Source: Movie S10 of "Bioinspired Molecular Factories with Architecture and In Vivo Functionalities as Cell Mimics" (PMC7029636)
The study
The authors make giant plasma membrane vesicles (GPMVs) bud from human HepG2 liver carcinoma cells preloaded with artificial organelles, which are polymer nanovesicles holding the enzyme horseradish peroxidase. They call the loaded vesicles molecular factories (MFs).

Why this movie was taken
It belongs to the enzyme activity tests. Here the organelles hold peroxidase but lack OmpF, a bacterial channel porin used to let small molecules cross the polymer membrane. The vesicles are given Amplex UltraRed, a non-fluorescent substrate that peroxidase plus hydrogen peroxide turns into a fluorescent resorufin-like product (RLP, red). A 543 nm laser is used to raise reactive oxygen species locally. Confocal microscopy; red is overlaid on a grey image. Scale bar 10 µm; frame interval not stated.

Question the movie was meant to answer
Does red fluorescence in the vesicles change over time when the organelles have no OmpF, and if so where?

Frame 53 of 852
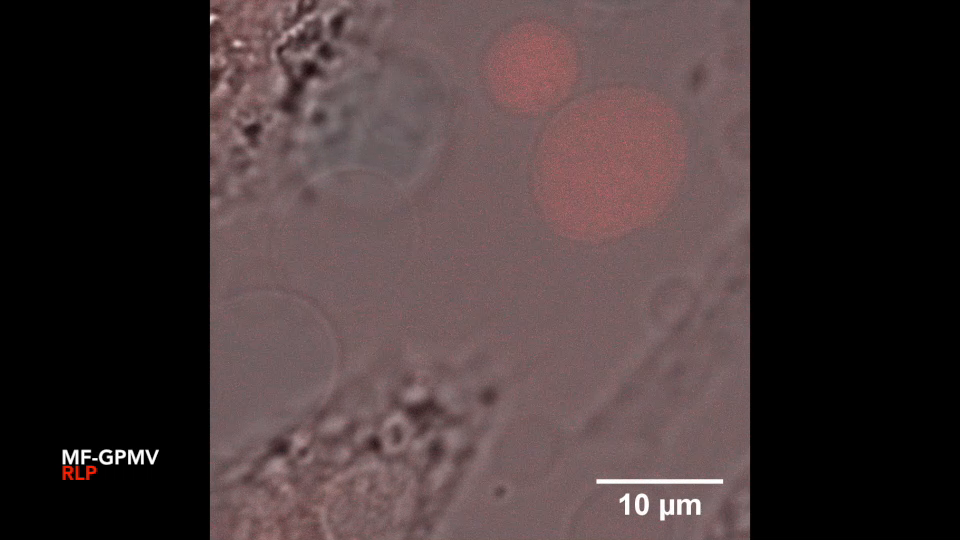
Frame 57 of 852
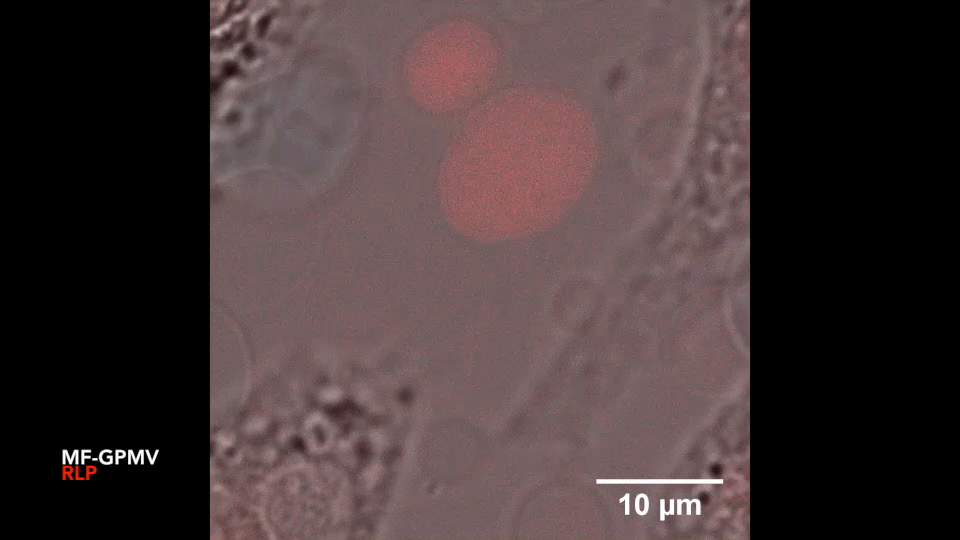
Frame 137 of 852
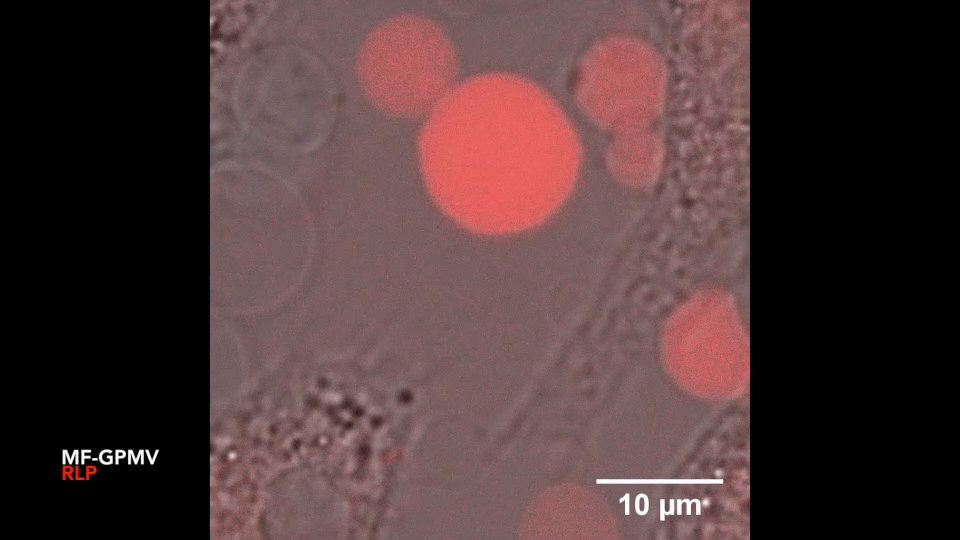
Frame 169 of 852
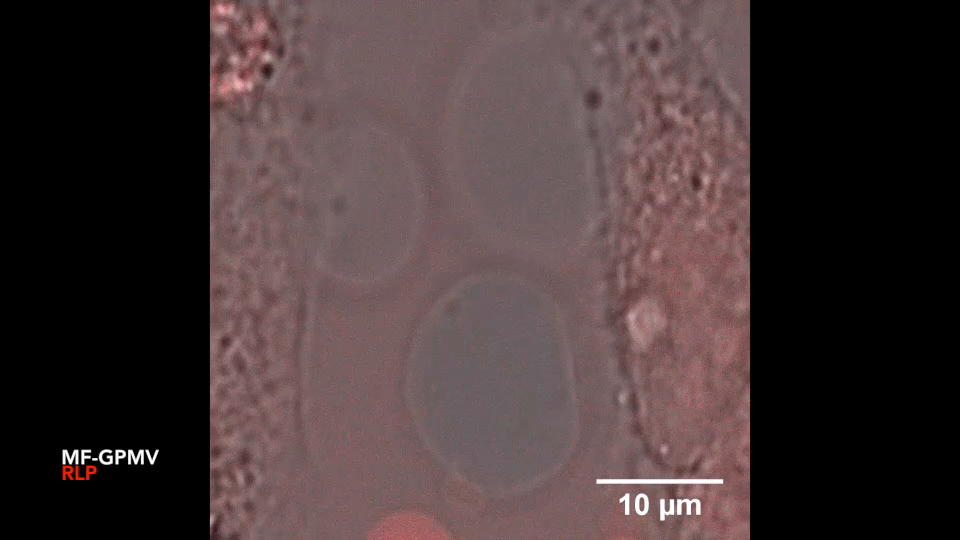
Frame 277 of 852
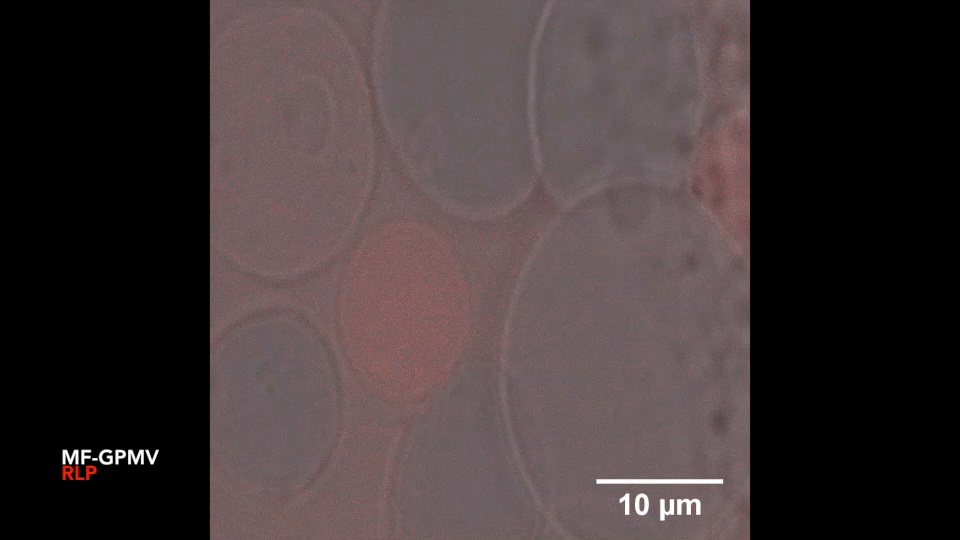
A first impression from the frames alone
Strong RLP conversion in a clip captioned as lacking the OmpF pore. Seen: selected vesicles rise from near medium level to near display saturation while the medium changes little. Established: the design needs OmpF to let substrate through the polymer wall, and earlier work reported peroxidase polymersomes without OmpF as inactive (PMC5859287). Inference: either this clip and its companion were exchanged, or substrate reaches an enzyme without OmpF through leaky walls, free peroxidase, residual HepG2 enzymes or photo-oxidation. The pore control cannot be read at face value.

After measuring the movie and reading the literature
Control and test movies appear to be swapped
The vesicles that light up in the file supplied as the "no pore" control are the same ones the paper prints as its "with pore" result, and the dark control scene is in the neighbouring file, so the two movies were very probably exchanged and the chemistry holds no surprise.

The first reader saw red peroxidase product build up in vesicles of a clip captioned as lacking the OmpF pore. The build-up is real. Six of six bright vesicles that I chose, at five sites, rise to 116-142 R-G units, while the field median stays within 16-36. Two other red vesicles rise less. Of five grey neighbours three stay nearly flat, one follows the medium (11 to 26), and one in the late cluster climbs from 24 to 41 where out-of-focus red overlaps it. A gain or focus change cannot give this mixture.

What is wrong is most likely the label. I have no acquisition metadata, so this is an inference, but it rests on both condition panels of the source figure. Figure 5C, the OmpF-equipped result, prints the late cluster of this very file. Figure 5D, the control without OmpF, prints a vesicle with two dark spots and its neighbours, which appear in the file supplied as Movie 9. A template search found each scene only there: 24 frames in the main file against a best score of 0.16 in the other, and 28 frames in the Movie 9 file against 0.16 in the main one. An earlier search gave a false match caused by the image border and was redone.

The curves fit the figure and contradict the file numbers. With OmpF they reach about 25,000-53,000 units; without it they are flat apart from one near 5,000. The Movie 9 file never exceeds 39 in 426 frames, against 144 here, and has two weak risers. In zebrafish three of three vesicles with OmpF gain about 40-110%, three of three without about 2-13%. Movies 8 and 11 match their captions.

The first reader's first option, exchanged clips, is therefore supported. Its alternatives are not needed for this clip but are not excluded as background. The paper's own bulk assay without OmpF reaches roughly 40% of the signal with it, and light alone can drive Amplex Red oxidation once resorufin is present. Whether enzyme, light or both produce the rise was not tested here.

The nearest earlier paper opened, PMC5859287, already reports that these organelles need OmpF. What remains is a practical note: read the file named Movie 10 as OmpF-positive and Movie 9 as the control, pending metadata. I found no correction notice in one search. There is no new biology.

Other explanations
1) Panels, plots and text reversed and movie files right, so OmpF-free organelles convert strongly: about 2%. For: the movie numbers. Against: Fig 5A bulk assay (about 15 RFU with, 6 without OmpF at 600 s), Fig 6H, Fig S22, PMC5859287. 2) Leaky polymersomes or free HRP: not needed for this clip; the roughly 40% bulk signal without OmpF counts against a fully closed wall and could explain the two weak risers in the Movie 9 file. Not tested. 3) Light-driven oxidation: 543 nm light is part of the design, and Amplex Red photo-oxidation is autocatalytic from a resorufin seed. It may contribute to the rise in either file; cannot be separated from HRP here. 4) HepG2 enzymes such as carboxylesterase (PMC4708625, abstract only): possible background; Fig S19, without organelles, shows 2 dark vesicles but red in the adjoining cell. 5) Gain, focus or display: 3 of 5 grey neighbours flat while bright ones rise excludes these as the main cause; display differs between files, so between-file ratios are rough.

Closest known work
PMC7029636 (source, opened): same vesicles and rise printed as OmpF-positive in Fig 5C; only the movie number differs. Nearest other paper opened: PMC5859287 (passages): HRP polymersomes with OmpF convert Amplex UltraRed in HeLa cells and fish macrophages, those without do not; same chemistry, no GPMVs. It says 'very low activity' in bulk and 'inactive' in fish, so the first reader's citation is nearly right. PMC7954804 (passages): autocatalytic photo-oxidation of Amplex Red; no vesicles or porin. PMC4708625 (abstract only): carboxylesterase makes resorufin. Left as new: only the apparent file exchange, which is a housekeeping point and not biology.

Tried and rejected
Duplicate files: 0 of 426 identical frames. Shifted numbering: Movies 8 and 11 fit their captions. First template search gave 0.94 for the 5D scene in the wrong file because the template included the black image border; repeated without it and the false match vanished. A check medians also included border; replaced. My earlier statement that all dark neighbours stay at 9-26 was too broad: 1 of 5 reaches 41. Figure-to-movie matching is by eye, since figures could not be loaded into scripts; only movie-to-movie exclusion is computed. The paper's decrease after irradiation stops was not tested: irradiation timing is not marked.

